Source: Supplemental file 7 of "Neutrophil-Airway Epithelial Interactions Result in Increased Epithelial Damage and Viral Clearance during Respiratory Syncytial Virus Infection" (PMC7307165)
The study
The authors grow primary nasal epithelial cells from healthy adults into a ciliated layer at an air-liquid interface, infect them apically with GFP-tagged RSV A2 or mock infect them for 24 or 72 h, then add human blood neutrophils to the apical side for 1 or 4 h. They examine the epithelium, the virus and the neutrophils.

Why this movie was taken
It is one of eight slow-motion videos (files 1 to 8) of ciliary beating after RSV infection and neutrophil exposure. The caption does not say which condition file 7 shows, so infection status, infection time and presence of neutrophils are unsure. It is a single grey transmitted-light view with no fluorescent marker, label, clock or scale bar. The methods give a 20× objective, 37°C and recording at 198 frames per second; the real interval between the 22 frames of this file is not stated.

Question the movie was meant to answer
Where in the field are cilia moving, and what is their beat like?

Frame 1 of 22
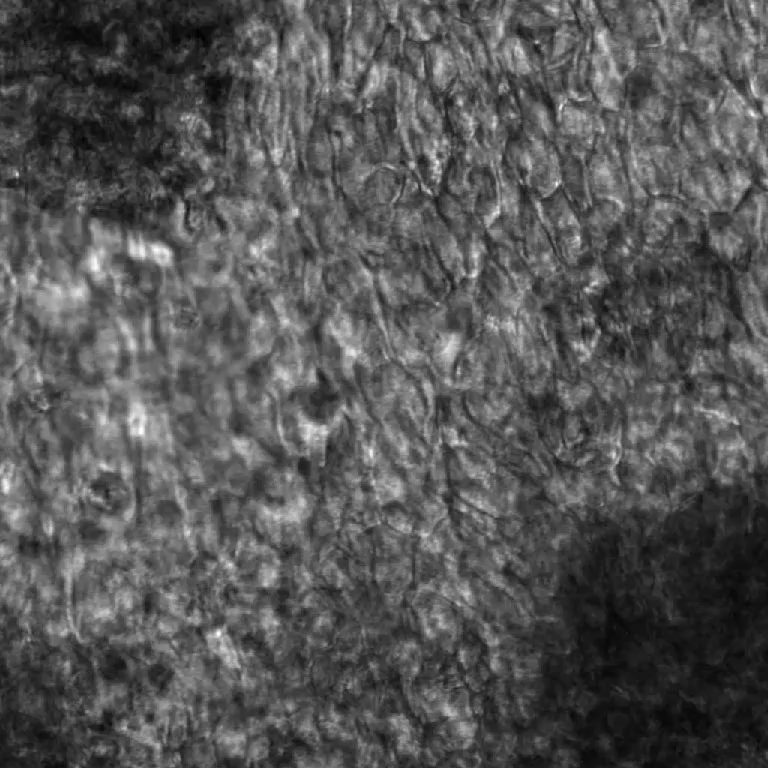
This is a human nasal epithelium grown at an air-liquid interface, where ciliated cells, mucus-secreting cells and basal cells form a layered sheet. Each mature ciliated cell normally carries a couple of hundred motile cilia. In them, axonemal dynein spends ATP to slide microtubule doublets, and the anchored axoneme turns that sliding into a bend: a fast power stroke, then a slower recovery stroke, typically around 10 per second at 37°C. Coordinated beating moves mucus and trapped virus along the airway. RSV infects mainly ciliated cells, and neutrophils can add proteases and oxidants, so the movie probes whether beating persists, and where.

The epithelium here is a continuous, crowded sheet. Cell borders are sharpest in one part, where many cells look elongated and roughly aligned, and blurred elsewhere, probably because the layer is uneven in height and the focal plane cuts it at different depths. Two dark areas at opposite corners may be thicker, piled-up cells or overlying mucus, or simply shading of the light. A few rounded, dark bodies sit among the cells; they could be shed epithelial cells, neutrophils or secretory cells, and nothing here separates these. Individual cilia are not resolved, and one still cannot show beating, infection or treatment.

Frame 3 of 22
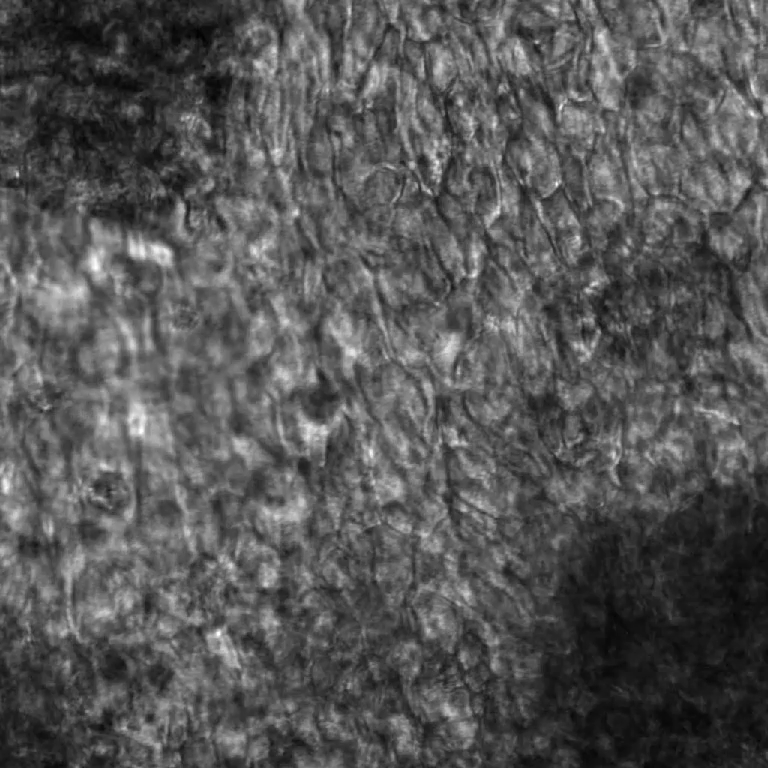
Cilia are probably already moving at several places in this sheet, while the sheet itself holds still: the cells keep their borders, and neither the tissue nor the focus drifts as a whole. Part of the first step is a slight change over the whole picture from video compression, but some places change far more than that. In the blurred part, the fine texture inside a large granular body and inside and beside a smaller speckled body rearranges three to five times as much as in quiet cells, in both steps. A small bright patch among the sharply focused cells changes too, its light shifting toward its base.

Change above fixed cells is what beating cilia would produce, because tufts sweeping over the apical surface alter how light is refracted without displacing cells anchored by their junctions. No stroke has yet been seen to go out and return, so beating remains a likely reading and not a finding. Still borders elsewhere do not show that those cells lack active cilia, since the focus there may lie below the ciliary layer.

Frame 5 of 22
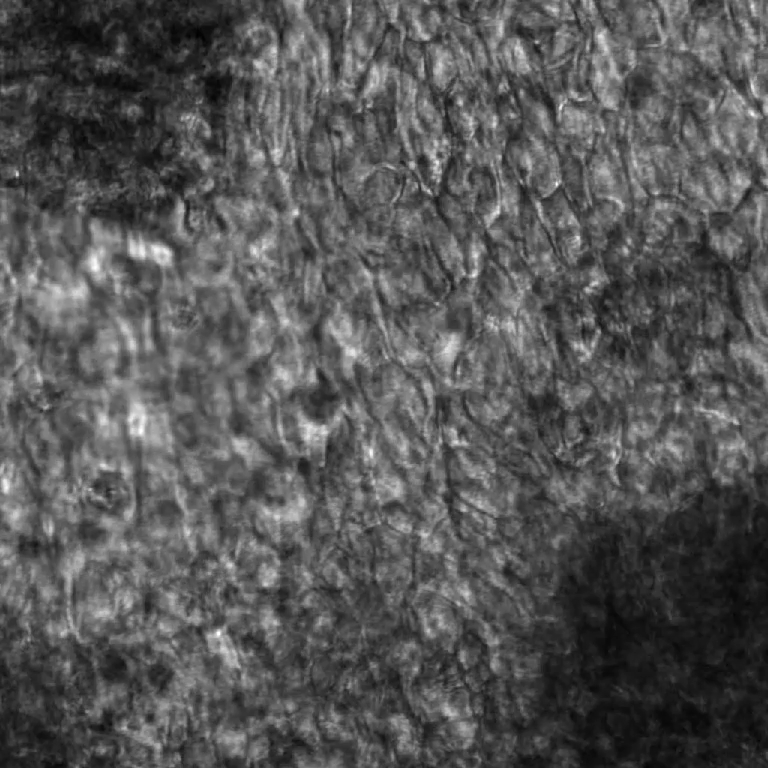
Cilia are probably reversing their bend at several spots, the first sign of a stroke that goes out and starts back. The smaller speckled body changes its inner texture strongly at the first step and largely undoes the change at the second. The small bright patch among the sharply focused cells turns away from the form it had two frames ago and back toward its first one. The grain of the largest granular body is recast as well, about five times as much as quiet cells change, while its outline and the cell borders stay put.

A change that undoes itself fits cilia held at their basal bodies better than granules wandering in cytoplasm, but one reversal is not a rhythm. The timing is puzzling: if these are successive frames at the recorded 198 per second, two steps last about 10 ms, only a tenth of a beat at 10 Hz, too short for an out-and-back movement. Wider spacing of the frames is one explanation. The bodies keep their places, though the interval may be too short to reveal drift, and a neutrophil's crawl would be far too slow to show.

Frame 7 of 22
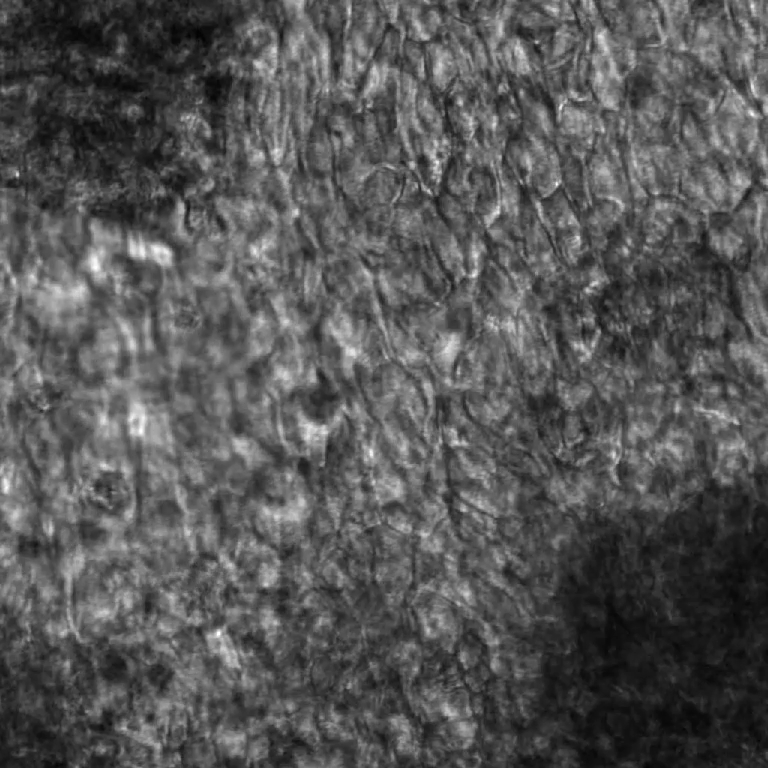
Cilia at several spots now appear to be repeating themselves, which is what beating would give. The small bright patch among the sharply focused cells has returned closely to the form it had four frames ago, after passing through the opposite form in between. The smaller speckled body resembles its state five frames back, and a small spot in the dim, blurred part of the sheet also comes back to an earlier state. The grain inside the largest granular body changes about five times as much as quiet cells do, without matching an earlier state as closely. Cell borders hold throughout.

Forms that leave and return at fixed places suggest anchored axonemes bending and recovering; Brownian granules would drift away from their first arrangement. With only one return at each spot, the rhythm is still tentative, and stroke direction cannot be read. The two granular bodies look crisp while the cells around them are blurred, so they probably lie at a different height, perhaps on the apical surface. They could be ciliary tufts seen end-on, or shed cells or neutrophils shaken by cilia beneath them. Their fixed positions give no sign of mucus transport, though the interval is short.

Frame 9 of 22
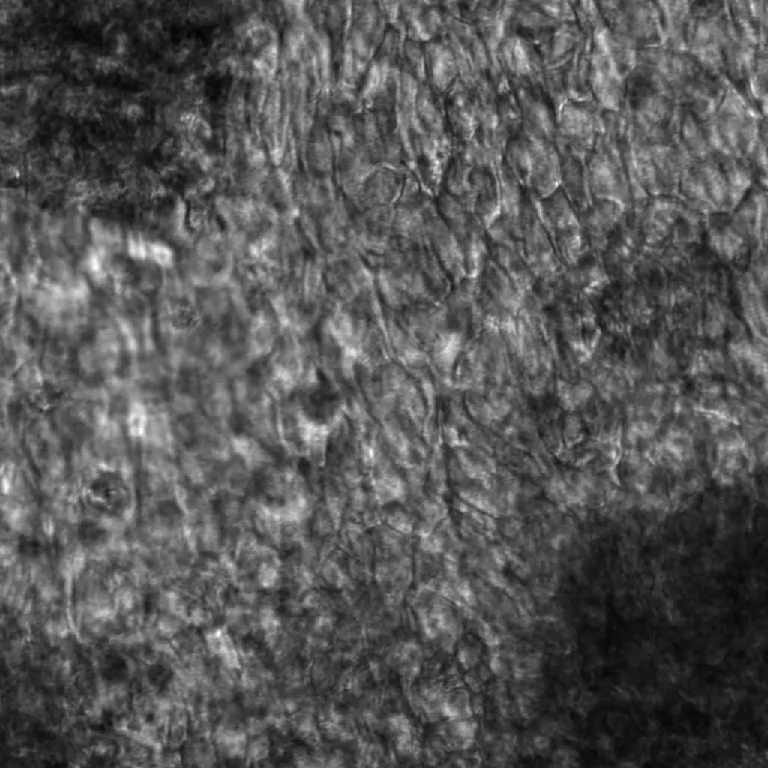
Cilia are probably moving at several separate spots while the cells between them keep still. The smaller speckled body changes most, ending very like its state five frames earlier. In the largest granular body, scattered grain gives way to short curved streaks on one side, its biggest rearrangement so far, while its outline holds. The small patch among the sharply focused cells swings the other way: its light moves from the base toward the tip, close to the form it had at the very start.

A tuft anchored to one cell and seen nearly end-on would behave this way, its cilia bending together and recasting the texture without moving the cell. The repeats at two spots now argue against granules wandering in cytoplasm. They do not identify the bodies, since a shed cell or a neutrophil resting on beating cilia could be shaken in the same rhythm. The direction of the stroke is still not resolved.

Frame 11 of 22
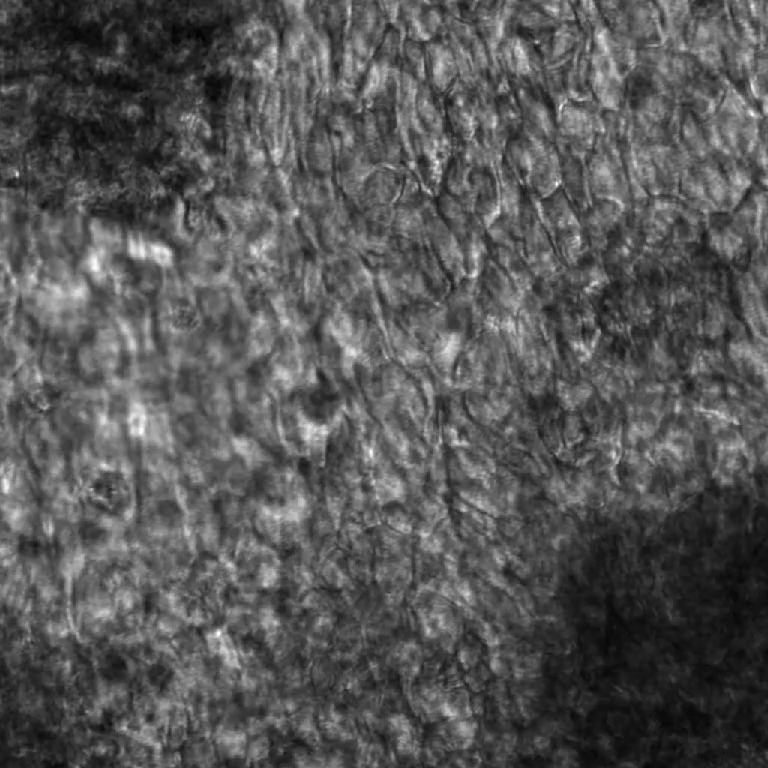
Cilia are probably swinging back at the same spots. In the largest granular body, the short curved streaks break up and scattered grain returns, reversing the last change, while its outline holds still. The small patch among the sharply focused cells goes from its tip-bright form back to the compact, base-bright one it had four frames ago. The smaller speckled body makes its change almost entirely at the first step and then rests, ending near its state of four frames ago.

Streaks that form and dissolve in place fit a tuft bending through one phase of its stroke and leaving it, with the basal bodies anchoring the cilia to the cell. The quick jump followed by a pause in the smaller body could reflect a fast power stroke and a slower phase, but with so few frames per cycle that is a guess. A spot in the dim, blurred part of the sheet now repeats a state from six frames back, so the spots do not all seem to keep the same time. Coordinated beating across the sheet is not demonstrated.

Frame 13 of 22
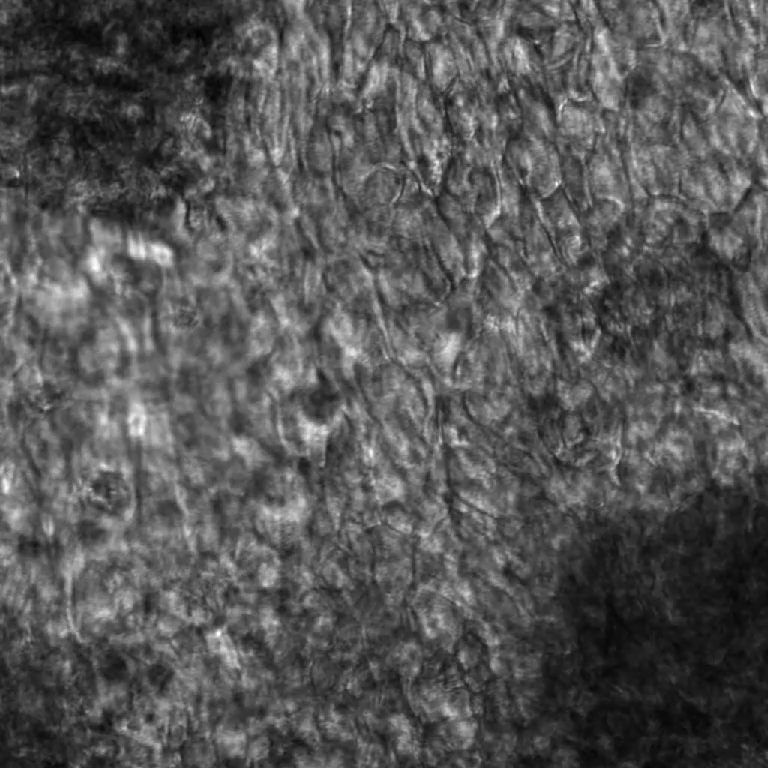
Cilia at several spots are probably well into another cycle, and they do not keep the same time. The small patch among the sharply focused cells holds its compact, base-bright form at first, then its light moves back to the tip, as it did four frames ago. In the largest granular body, a curved streak gathers again along one side, and its texture comes back toward the state of four frames earlier. The smaller speckled body goes on changing moderately. A spot in the dim, blurred part returns almost exactly to a state five frames old.

Separate spots repeating after four and after five frames would be expected of separate ciliated cells, each driven by its own dynein and only loosely coupled through the fluid. The timing still argues against 198 frames per second in this file: four or five frames would last only 20 to 25 ms, a beat of 40 to 50 per second, whereas airway cilia at 37 °C beat at about 8 to 25 per second [PMC7312665]. The frames are probably spaced more widely. No shared wave links the spots.

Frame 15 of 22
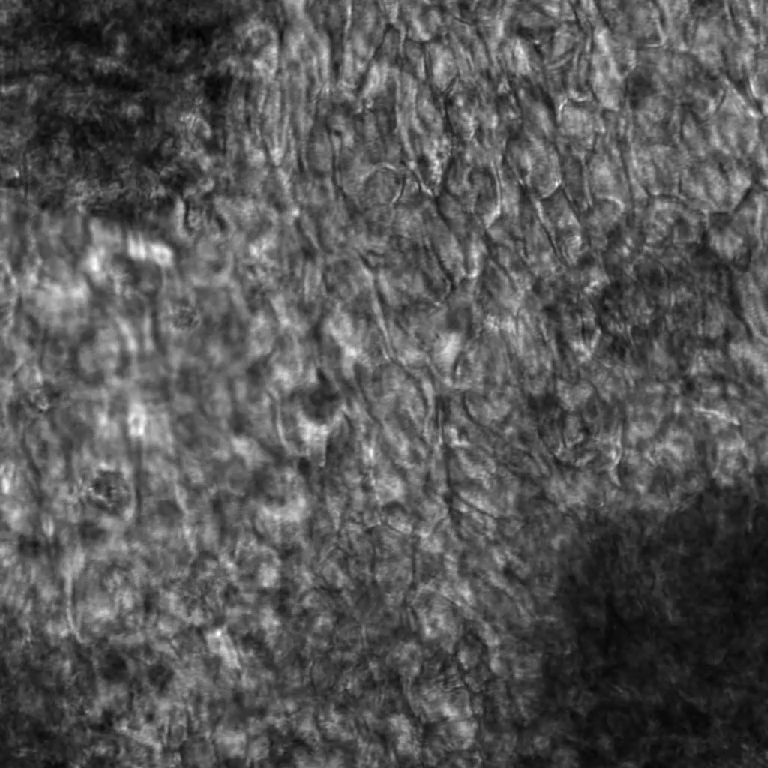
The tuft in the small patch among the sharply focused cells keeps up a regular beat, the clearest in the movie so far. It stays tip-bright for the first step, then goes back to the compact, base-bright form seen around frames 7 and 11, while the cells beside it hold still. The largest granular body swings too, losing its gathered streak and returning partly to its state of four frames ago. In the smaller speckled body the second step brings the biggest single change it has shown.

A form restored every four frames in one place is what anchored axonemes bending and recovering would give; granules drifting in cytoplasm would not restore it. The swing in the small patch has also been larger over the last two cycles, perhaps because the stroke widened or because the cilia came into better focus. Sparse sampling could still disguise a faster beat. The spots keep separate rhythms, with no shared stroke visible that could carry mucus across the sheet.

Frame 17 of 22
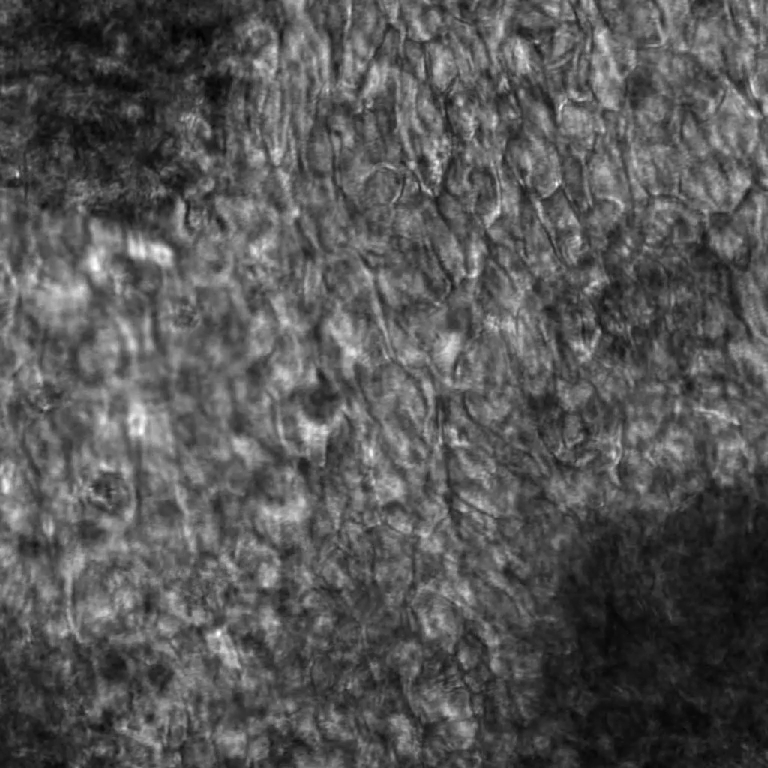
The tuft in the small patch among the sharply focused cells completes about its fourth cycle. It keeps its compact, base-bright form for the first step, and by the second its light has moved to the tip, in the widest swing it has shown. Anchored cilia would do this if axonemal dynein kept bending them and letting them recover, so this cell probably still has ATP and working axonemes.

The largest granular body reverses over the same interval: grain gathers near its centre, then gives way to a darker centre with short streaks on one side, much as it looked four frames ago. Its repeats are blurrier, as they would be if several tufts within it beat out of step. The smaller speckled body also keeps changing, several times more than quiet cells. Neighbouring cells hold their borders, so the movement stays local and the spots share no visible wave. Sparse active cells, or a focal plane that catches only a few tufts, would look alike, so this patchiness cannot be pinned on RSV or neutrophils.

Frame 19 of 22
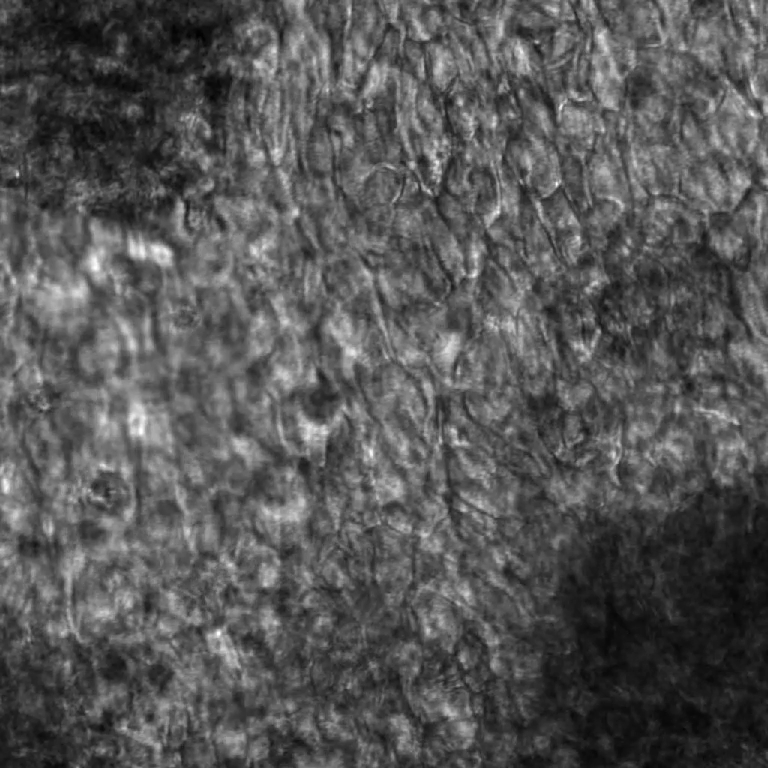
The tuft in the small patch among the sharply focused cells swings back once more. It stays tip-bright for the first step, then returns to the compact, base-bright form of four and eight frames ago, while its neighbours stay put. The smaller speckled body barely changes at first and then jumps, losing some of its dark grain and coming back to a state seen ten frames earlier. The spot in the dim, blurred part returns to states it held six and eleven frames ago.

In the largest granular body, a bright curved streak forms along one side and then partly breaks up around a dark centre, reversing its last state.

Repeats of about four, five and five and a half frames at separate places mean that these cilia cannot be locked to one another, and that compression, which should give one common rhythm, is unlikely to be the cause. If four frames are one beat at 10 Hz, the frames would be about 25 ms apart, but that is a guess, and sparse sampling could hide a faster beat. Nothing is carried between the spots.

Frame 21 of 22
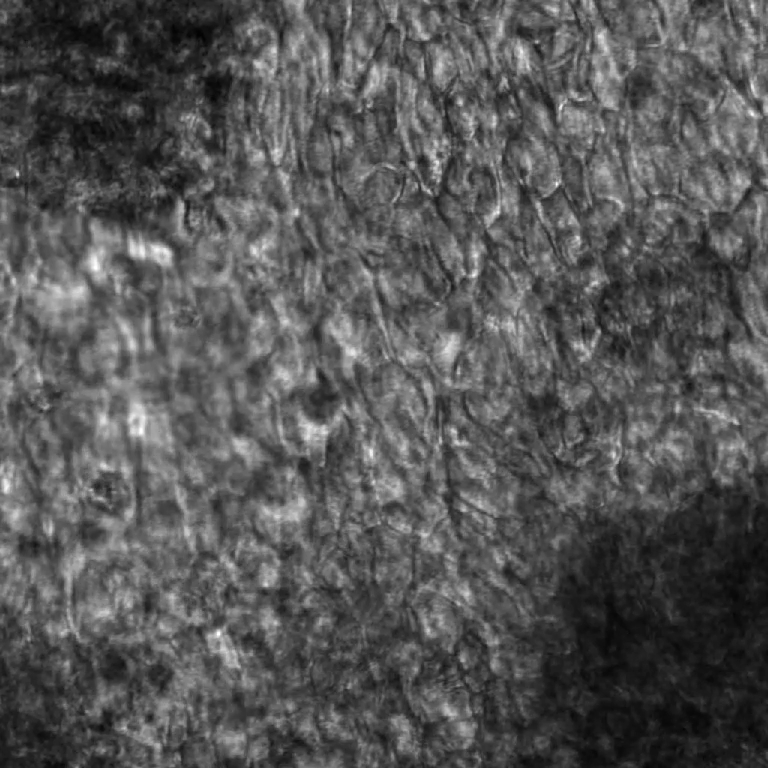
The tuft in the small patch among the sharply focused cells finishes about its fifth cycle. Its compact, base-bright form lasts through the first step, then its light moves to the tip by the second, almost exactly as four frames ago and in the widest swing of the movie so far. This regularity favours dynein-driven bending of anchored axonemes over granules jostling at random. Without the frame interval it still gives no rate, and aliasing could disguise a faster beat.

The smaller speckled body moves strongly at both steps, and by the end resembles its state of three frames ago. Its inner changes are less regular than those along its flank, as if a body resting among cilia were being jostled. In the largest granular body, streaks and dark grain shift around the centre, and a curved bright streak lies along its lower side by the end.

Motion remains patchy, with no shared wave or visible transport. Neighbouring cells might carry still cilia, none, or cilia out of focus, so this pattern cannot reveal whether virus or neutrophils were present.

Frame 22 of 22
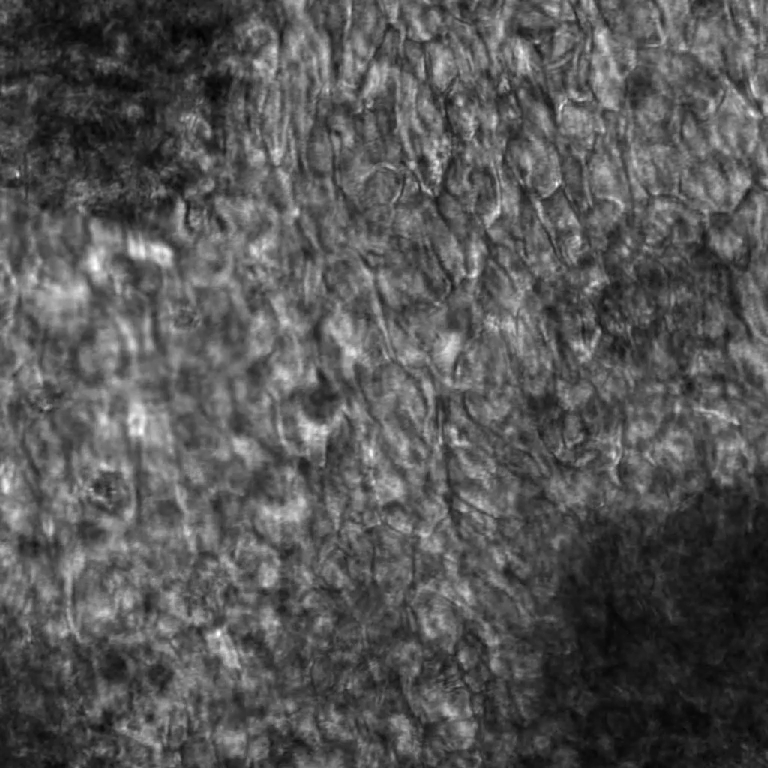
The tuft in the small patch among the sharply focused cells is probably leaving the tip-bright end of its cycle. Its light is still drawn toward the tip but less so than one frame ago, and the movie ends before the base-bright form returns. The largest granular body has swung again, back close to its state nine frames ago and opposite to that of two frames ago, with a curved streak still along its lower side. The smaller speckled body rests. The other cells hold their borders.

Over the whole movie, local motion repeats at many separate spots, probably dynein-driven cilia, from the first frames to the last. The best-resolved spots take about 4 to 5.5 frames per cycle, so each shows four or five beats. With an unknown interval, this gives no beat frequency. Their differing rhythms rule out one shared beat, and no transport appears, though so few beats may be too short a time to show it. Still or absent cilia elsewhere cannot be told from cilia out of focus, so the condition remains undetermined.

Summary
Ciliated cells of the nasal epithelium normally clear mucus and trapped virus because axonemal dynein, powered by ATP, bends hundreds of anchored cilia per cell in repeated strokes. In this movie the sheet stays put for all 22 frames while its surface flickers at many separate spots, from the first frames to the last. The clearest is a small patch among the sharply focused cells, whose light rocks between base and tip every four frames: tip-bright at frames 9, 13, 17 and 21, base-bright at 7, 11, 15 and 19, with a swing that grows from frame 13. The largest granular body repeats about every 4.5 frames, and streaks form and dissolve inside its steady outline. The smaller speckled body moves strongly; its flank repeats about every five frames but its interior is irregular. A spot in the dim, blurred part takes about 5.5 frames. Such recurrence at fixed places probably reflects anchored cilia bending and recovering. No shared beat or transport appears.

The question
The movie answers this largely for place and partly for beat. Cilia are probably moving in scattered spots covering about a tenth of the field, mostly in the blurred part where the two granular bodies lie, with fewer among the sharply focused cells and hardly any detectable in the dark, featureless corner. The beat is a local back-and-forth of about 4 to 5.5 frames per cycle, so four or five beats per spot. Individual cilia, stroke direction and amplitude are not resolved. At 198 frames per second these cycles would mean 36 to 48 Hz, above the 8 to 25 Hz of airway cilia at 37 °C [PMC7312665]. A related nasal RSV model beat at 13 to 15 Hz [PMC7406857]; a similar rate here would put frames about 15 ms apart, roughly every third recorded frame, but that is a guess. Elsewhere, cilia could be still, absent or out of focus. Infection and neutrophil exposure cannot be inferred.

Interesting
1. The spots keep different rhythms, from about 4 to 5.5 frames. Separate tufts may beat without enough neighbours to couple through the fluid. I am fairly sure of the difference, less of the cause. High-speed focal stacks with acetylated-tubulin staining would show whether neighbours are missing.

2. Moving texture covers less of this field than in five sister movies measured the same way, about 10% against 22 to 45%. The culture may have fewer working cilia, or the focus may lie deeper and the contrast be weaker. Conditions are unlabelled, so the cause is open. Matched focal planes and several fields per condition would decide. The different local rhythms make a compression cycle unlikely; a dynein inhibitor should abolish a ciliary signal.

3. Cells in the sharply focused region look elongated and roughly aligned. They may be spreading to repair the layer, under tension, or simply cut at a basal plane. The shape is clear, but the explanation is a guess. Staining for ZO-1, the basal marker KRT5 and cilia in confocal stacks would identify their level and type, and imaging for hours would reveal any migration.

